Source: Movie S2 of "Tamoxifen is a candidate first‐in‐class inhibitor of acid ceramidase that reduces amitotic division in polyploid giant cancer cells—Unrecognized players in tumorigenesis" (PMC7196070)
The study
The authors irradiate cultured human cancer cells (prostate, melanoma, glioblastoma), study the polyploid giant cancer cells (PGCC) found afterwards, and test what drugs acting on the enzyme acid ceramidase do to them.

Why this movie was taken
It is part of the basic description of PGCC recovering from radiation. The cells are PPC1 human prostate adenocarcinoma cells; the usual dose for this line is 8 Gy, with PGCC appearing at about 48-60 h. No inhibitor is mentioned for this movie. Single panel, phase contrast, 20x objective, no fluorescent marker; grey levels only show cell shape and optical density. Images were taken every 15 min, so the 51 frames would cover about 12.5 h if none were skipped; no clock is printed and the time since irradiation is not given. The movie was cropped. Scale bar 50 µm. The identification rests on file order and label; the frames alone do not exclude a companion movie from the same study.

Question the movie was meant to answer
What do giant cells do over several hours after radiation, and how do their shape and surroundings change?

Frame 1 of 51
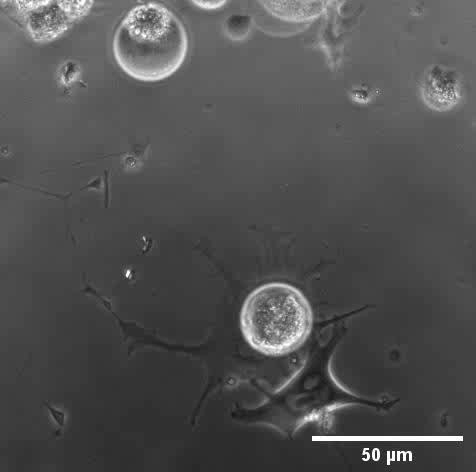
These are PPC1 prostate cancer cells, probably filmed days after irradiation. In irradiated cancer cells generally, DNA damage can disrupt mitosis or cytokinesis while genome replication continues, leaving polyploid giant cells. Most cells die, but some giants persist and can later produce smaller progeny. The movie asks what such survivors do over hours, as actin-driven protrusion, adhesion and contraction shape them and dying neighbours surround them.

At the start, living and failing cells are mixed. A stellate cell in the lower part of the field holds itself under tension between adhesions, its edges arching inward between pointed arms; the ovals in its body may be nuclei or vacuoles. Beside it, a very thin cell sends long, branched processes across roughly 80 µm, making it a candidate giant, although phase contrast cannot show DNA content. A round, granular cell about 24 µm wide sits over or against it. The faint fibres radiating around this sphere could be the thin cell's arms or the sphere's own retraction fibres, so it could be dying, arrested in mitosis or merely detached.

Near the top, a cell has ballooned, its granular contents pushed to one side of a swollen, clear blister, which suggests lost volume control and probably necrotic death. Scattered fragments and abandoned-looking strands suggest earlier death or retraction.

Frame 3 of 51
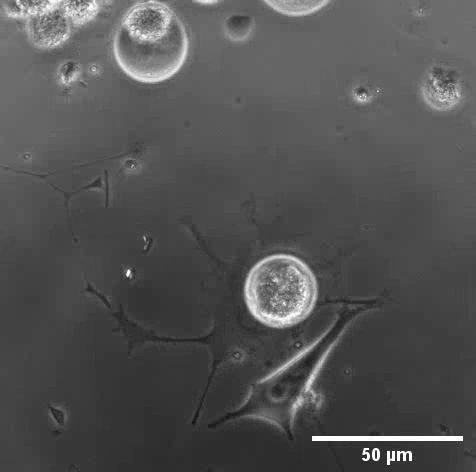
The stellate cell is remodelling its adhesions. Within the first 15 minutes it withdrew the arm that pointed away from its neighbours, a reach of roughly 25 µm. Detachment of that anchor, followed by actomyosin recoil, would explain the speed. Released on that side, the cell narrowed into a spindle, lengthening its arm toward the thin cell's process and then its opposite lower arm. The oval with a dark spot, probably a nucleus with a nucleolus, now lies in the broad lower part, and debris still sticks to the flank.

The granular sphere moved about 10 µm away from the stellate cell without changing size or dividing. The thin cell's long side arm stayed in place while its upper arm reached outward, so the arms probably belong to that cell, which may be carrying the sphere or be its flattened margin.

Some strands I called abandoned have lengthened or reconnected, so they probably belong to a living cell. The ballooned cell is unchanged.

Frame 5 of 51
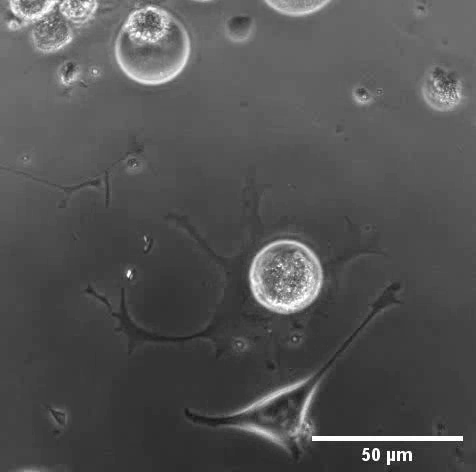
The thin cell is withdrawing where it meets the stellate cell and extending elsewhere. Within the first 15 minutes the process lying against the stellate cell's upper arm disappeared, and over the same 15 minutes the stellate cell's lower arm reached the tip of the thin cell's downward process. By 15 minutes later that process, about 20 µm long, had collapsed to a stub. Contact inhibition of locomotion would fit, but so would mechanical dislodgement of a weak adhesion; one encounter cannot separate them.

Meanwhile the thin cell pushed its outer arms farther from its neighbour, and its margin was pulled into a smooth arc between two arms, implying contractile tension. The sphere moved about 5 µm the same way, undivided, strengthening the case that it is carried by, or part of, this living cell.

The stellate cell's body slid away, drawing its upper arm into a thin stalk behind an anchored tip.

The strands farther off lost a branch and merged, again suggesting active retraction. The ballooned cell shows no recovery.

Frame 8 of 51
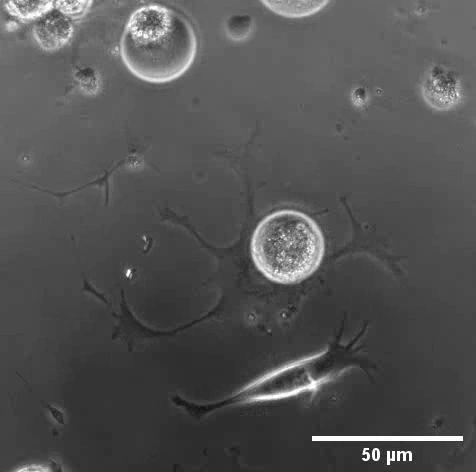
Both living cells are migrating by renewing adhesions at one end and releasing them at the other. The stellate cell first pushed cytoplasm into its thin stalk, whose base thickened and sprouted spikes. In the last 15 minutes its lower anchor let go and the far stalk disappeared, leaving a spindle with a fan of finger-like protrusions at the new front. Actomyosin tension probably stored up until the adhesion failed, hence slow loading and sudden release; the fan suggests actin-driven spreading.

The thin cell kept moving away, its upper arm gaining roughly 15 µm, while a second side arm, opposite the long one, spread and forked. The sphere advanced about 10 µm steadily, and small vesicle-like bodies behind it moved the same way, so all probably ride on one cell as its rear withdraws. The sphere may be its rounded main body, but a carried dying cell is not excluded.

The collapsed downward process did not regrow. Instead a separate fine thread, starting beneath the sphere some 15 µm away from that stub, reached the stellate cell's edge, then vanished as that cell reshaped. New contact so soon after the collapse weakens simple contact inhibition. The ballooned cell shows no recovery and has swollen slightly since the start, from about 24 to 25 µm.

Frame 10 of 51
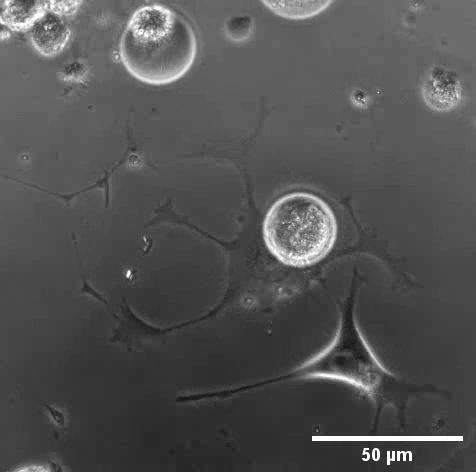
The stellate cell is resolving its broad leading fan into competing fronts. In the first 15 minutes the fan split into an arm pointing at the thin cell and a spiky front pointing forward; over the next 15 both lengthened, the forward one reaching about 20 µm beyond the old fan. Actin probably drives each front outward while actomyosin pulls the edges between them into arcs. Its rear tip stayed anchored while the foot slimmed into a taut tail about 40 µm long, so tension may again be loading before release.

The thin cell kept advancing away: its upper arm forked and extended roughly 10 µm, and the sphere and vesicle-like bodies followed, the sphere moving about 7 µm at a steady pace, undivided. Although the stellate arm now points at its margin, the thin cell's nearby side arm did not collapse; whether they touch is unclear.

The farther strands lengthened at two tips, supporting a living cell. The ballooned cell is unchanged.

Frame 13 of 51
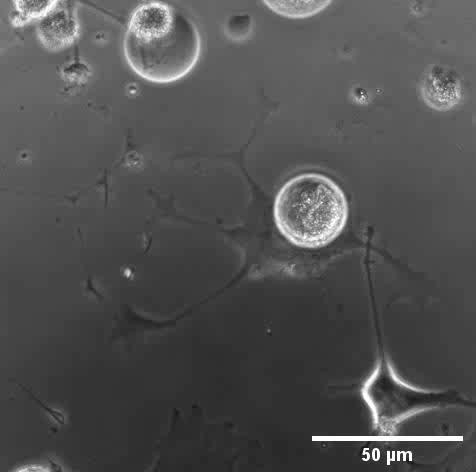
The stellate cell has repeated its load-and-release cycle. The rear tail thinned and bent slightly while its tip stayed anchored, then in the last 15 minutes collapsed from about 40 µm to a stub, probably as its adhesion failed under actomyosin tension. The forward front consolidated into a thick arm and the body followed it, so this front appears to have won. The losing arm, still held at its tip, drew out into a 40 µm thread as the body left.

That thread's tip had advanced about 14 µm, onto or across the thin cell's side arm. The side arm narrowed and its upper branch shortened, but it did not collapse, further weakening contact inhibition as a reliable response. The thin cell kept moving away, carrying the undivided sphere about 7 µm.

A faint, spiky margin entered from below, probably another spread cell. The farther strands also faded, but a focus shift could explain that. The ballooned cell shows no recovery, though a strand now reaches it from the neighbouring cluster.

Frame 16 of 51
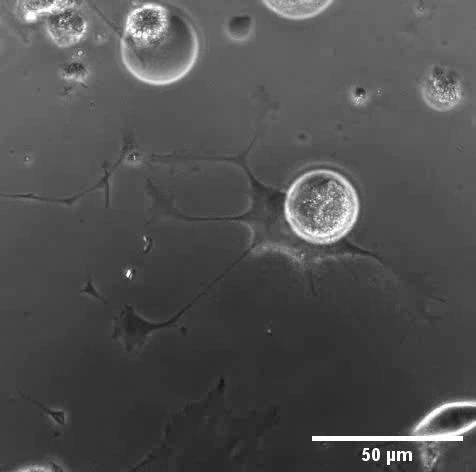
The stellate cell has repeated its load-and-release cycle, and this time it seems to have pulled on its neighbour. For 30 minutes the body moved away, about 13 µm in all, while its thread stayed held at the thin cell's side arm. The thread's end was then dragged roughly 13 µm toward its owner, stopping at a small bead where arm and thread ran as one bent line. That suggests adhesion between the cells, although simple overlap could look similar. In the last 15 minutes the thread vanished and the body snapped into a spindle, leaving the field, as expected when a tensed attachment fails.

The thin cell kept its side arm and extended a branch of its upper arm about 8 µm, nearly reaching the farther strands. Two other arms straightened, implying continued tension. The sphere, still undivided, slowed to about 4 µm and shifted sideways.

The strands are distinct again, favouring a focus shift for their fading. The spiky cell below advanced. The ballooned cell is swelling slowly, now nearly 26 µm wide against 24 µm at the start, which suggests water is still entering.

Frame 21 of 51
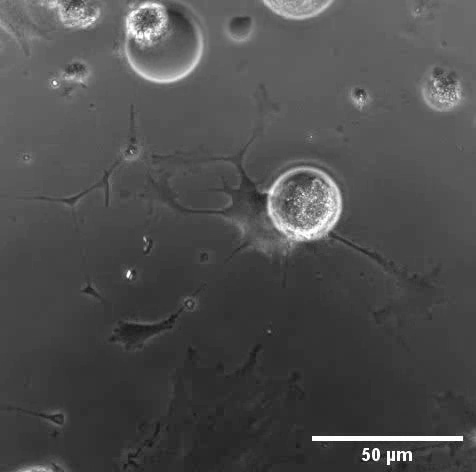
The thin cell appears to have pinched off, or thinned beyond visibility, one of its long arms. For an hour a small bead near the arm's base crept outward while the foot end thickened. In the last 15 minutes the arm parted: the bead slid on to the foot, which contracted into a dense, elongated piece, leaving a short stub on the body and a gap of about 10 µm. Axial tension on a thinning tube, with cytoplasm draining into its adherent end, would explain this. The piece shows no clear nucleus, so it may be a cytoplasmic fragment; small progeny cannot be claimed, and an unresolved thread may remain.

The body advanced about 5 µm, mostly as the arm parted, drawing its rear arm taut. New spikes grew from the formerly smooth arc between its forward arms, suggesting local actin protrusion. The sphere stayed attached and undivided.

The farther strands grew a spike of about 12 µm, and the cell below advanced about 10 µm on a broad front, making it another candidate giant. The ballooned cell shows no recovery.

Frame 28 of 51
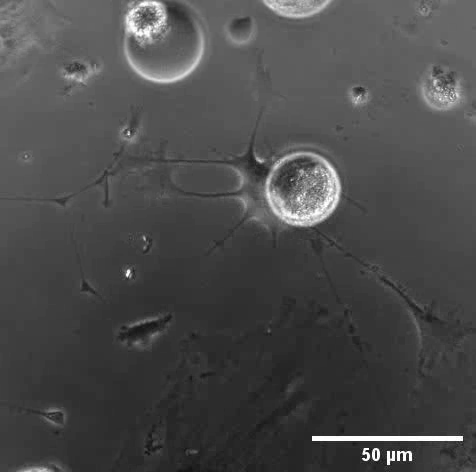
The thin cell is being stretched between fronts that advance in opposite directions. Its upper foot moved about 11 µm outward on a thinning stalk. The arm I called a rear arm lengthened from roughly 35 to 47 µm as its spread foot crawled away and pulled its margin into an arc, and its stalk thinned and beaded. That foot is therefore a competing front, not a passive tail. A new thread also reached over 40 µm, onto or over the broad cell's margin as that cell advanced. The spikes in the arc withdrew, and the two side arms appear joined beyond a smooth oval gap; one reaches the farther strands, though overlap could mimic contact.

The sphere moved only about 5 µm with the body. Staying undivided for nearly seven hours makes normal mitosis unlikely, though not arrest. Its granules are drawing gradually to one side, leaving a darker zone opposite.

The separated piece absorbed its bead and thread, compacted, then stayed still, supporting separation. The body's stub regrew without visibly reconnecting. The ballooned cell shows no recovery.

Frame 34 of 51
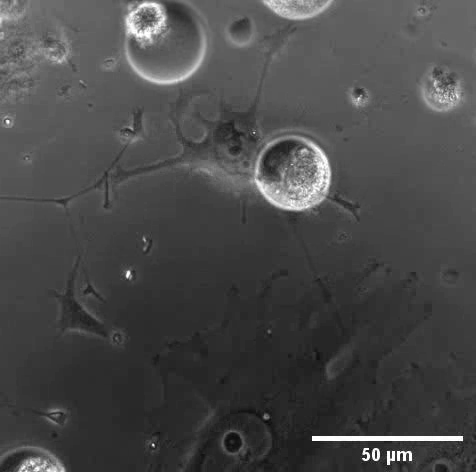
The thin cell has lost its tug-of-war: within 15 minutes its stretched arm broke or detached from the distant foot, whose remnant rounded into an elongated body and left the field. That foot may therefore be a fragment or even another cell, rather than the front I assumed. Released, the thin cell withdrew the stub, spread between its side arms until the oval gap closed, and moved its main body out beside the sphere. A nucleus-like area with dark spots now lies outside the sphere, making a carried neighbour likelier than a rounded main body. The sphere's granules have kept drawing aside, and the dark zone is now a clear crescent resembling the ballooned cell, so the sphere may be failing.

The separated piece, still during the previous interval, elongated, crawled roughly 20 µm and spread. Cells stripped of their nuclei can still migrate on flat surfaces (PMC7500557), but a hidden nucleus is possible.

The broad cell advanced about 9 µm, bringing partly into view a probable nucleus about 25 µm wide with one prominent nucleolus, stronger support for a giant. The ballooned cell keeps swelling slowly, now about 27 µm wide.

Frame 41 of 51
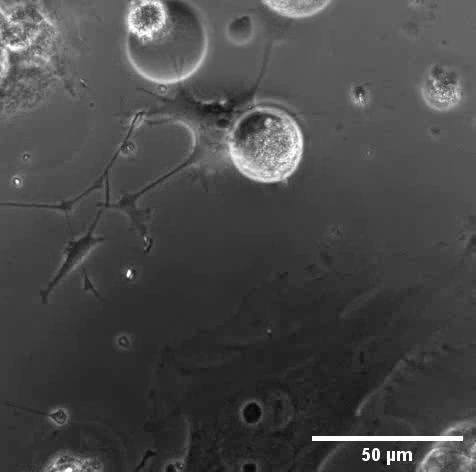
The thin cell has shifted its grip from the broad cell toward the ballooned one. It withdrew its short trailing arm within about 30 minutes and closed the curled gap at its front. It then spread spiky processes to the ballooned cell's edge and the farther strands. Its lower side arm forked, then drew taut, leaving a deep arc that suggests actomyosin tension between adhesions. Of the sphere's 13 µm advance, about 8 µm came in the last 15 minutes, as the last trace of the thread toward the broad cell disappeared, so a yielding tether probably set the timing.

Inside the sphere's dark crescent a pale round body showed for a while, and the opposite margin bulged slightly. The crescent then shrank as granules spread back into it, weakening my suggestion that the sphere was failing, though a rotating cell could look similar.

The separated piece became a spindle and crawled about 17 µm to the strands' foot. Five hours' survival makes a hidden nucleus or an unresolved link worth considering, without proving progeny.

The broad cell's nucleolus advanced about 12 µm while its front smoothed, so its body is catching up. The ballooned cell shows no recovery.

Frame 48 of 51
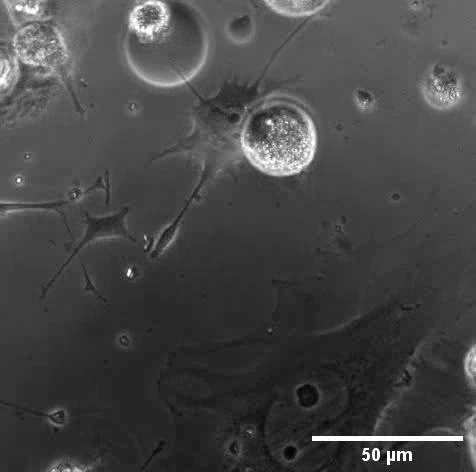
The thin cell has disengaged from the strands and is sending out new fronts. The thread linking its upper side arm to them beaded, then broke within 30 minutes, as a thinning membrane tube can under tension, and over the same time the foot of its lower side arm let go of them too. The strands' branch recoiled, while the thin cell's upper side arm stayed extended briefly, then withdrew. Spikes then spread around its body, one over the ballooned cell's edge, and a broad lobe extended and retracted in about half an hour, consistent with exploratory actin protrusion. Its remaining side arm has gathered cytoplasm into an elongated outer swelling on a narrow stalk, resembling the earlier pinch-off, but still joined.

The separated piece crawled about 13 µm and became star-shaped, still without a clear nucleus. The sphere remains undivided.

In the broad cell, the main nucleolus moved about 19 µm, slowing with time. A second one has come into view about 19 µm away, keeping nearly constant spacing while the line between them turned. The nuclear outline is notched between them, so either one lobed giant nucleus is turning, or two nuclei are moving together.

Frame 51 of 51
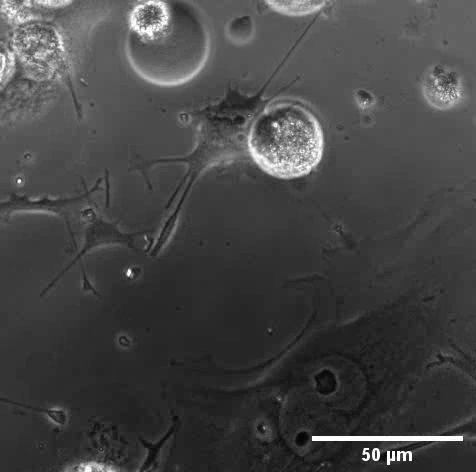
The broad cell is migrating obliquely, with spreading on its far side exceeding retreat of its near margin. Its ruffled edge moved outward about 13 µm in 45 minutes, consistent with actin-driven spreading, while the opposite margin was drawn into a smooth arc, implying actomyosin tension. The main nucleolus advanced about 8 µm and its partner followed, their spacing widening by only about 1 µm. The envelope stays indented between them, its two rounded outlines still meeting, so two overlapping nuclei and one lobed nucleus remain equally plausible.

The thin cell withdrew its spike from the ballooned cell within 15 minutes and extended a forked arm. A faint thread now runs from beneath the sphere toward the broad cell's front, perhaps a renewed contact. Its swollen lower arm evened out without pinching off, so cytoplasmic pooling need not lead to separation. The separated piece stays spread, reaching that arm's tip.

The film ends with neither candidate giant having divided: it shows survival and motility, not progeny formation.

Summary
These cells move by pushing out thin, probably actin-driven fronts, loading tension between adhesions, then releasing suddenly. The stellate cell withdrew one arm by 0.25 h, released a rear anchor by 1.75 h and another by 3 h, then snapped free of the thin cell's arm and began leaving at 3.75 h. The thin cell travelled on while a granular sphere beside it moved about 59 µm net over 12.5 h, undivided. Between 4.75 and 5 h one of its arms parted; the outer piece compacted, then crawled and reshaped until the end. Another stretched arm broke or detached between 6.75 and 7 h, and the cell re-spread elsewhere. At about 10.5 h it let go of the farther strands.

A very broad cell entered by about 3 h, showed a nuclear region by about 7.5 h, and kept advancing, ending with two prominent nucleoli in a lobed nucleus or two nuclei. The ballooned cell never recovered and swelled steadily from about 24 to 28 µm while its granules compacted.

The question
The movie answers partly. The broad cell, the best giant candidate, spread and migrated by ruffling at its edge, and its nucleus followed (frames 34 to 51). The thin cell, a weaker candidate, repeatedly extended, stretched, lost and replaced arms (frames 1, 8, 16, 34 and 51). Their surroundings changed by contact, transient tethers, departure of the stellate neighbour, arrival of the broad cell, and persistent dying cells and debris. No division was seen; the separated piece cannot be called progeny. Ploidy, time since irradiation, and whether radiation caused this behaviour remain unknown, as there is no DNA label or unirradiated control.

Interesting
1. The separated piece survived for about 7.5 h (frames 21 to 51), at first nearly still, then crawling. It may be an anucleate cytoplast, since cells without nuclei can migrate on flat surfaces (PMC7500557), or a small cell with a hidden nucleus. Separation is fairly likely; its nature is uncertain. A live DNA dye plus a membrane marker would decide.

2. The sphere travelled with the thin cell and kept its size near 24 to 25 µm, while its granules drew gradually to one side over the first nine hours and then partly spread back. It may be a dying or arrested neighbour carried by adhesion, or less likely part of the same cell. Joint movement is clear; the link is not. Mixed, differently labelled cells, a viability dye and confocal stacks would test this.

3. The ballooned cell swelled slowly, roughly 1.5-fold in volume if spherical. This could be water entry through a membrane that still holds osmotic gradients, during prolonged necrotic death. The widening is fairly certain, as it was steady while other round bodies nearby kept their size; the mechanism is a guess. Propidium iodide timing, osmolarity changes and three-dimensional volume measurement would test it.

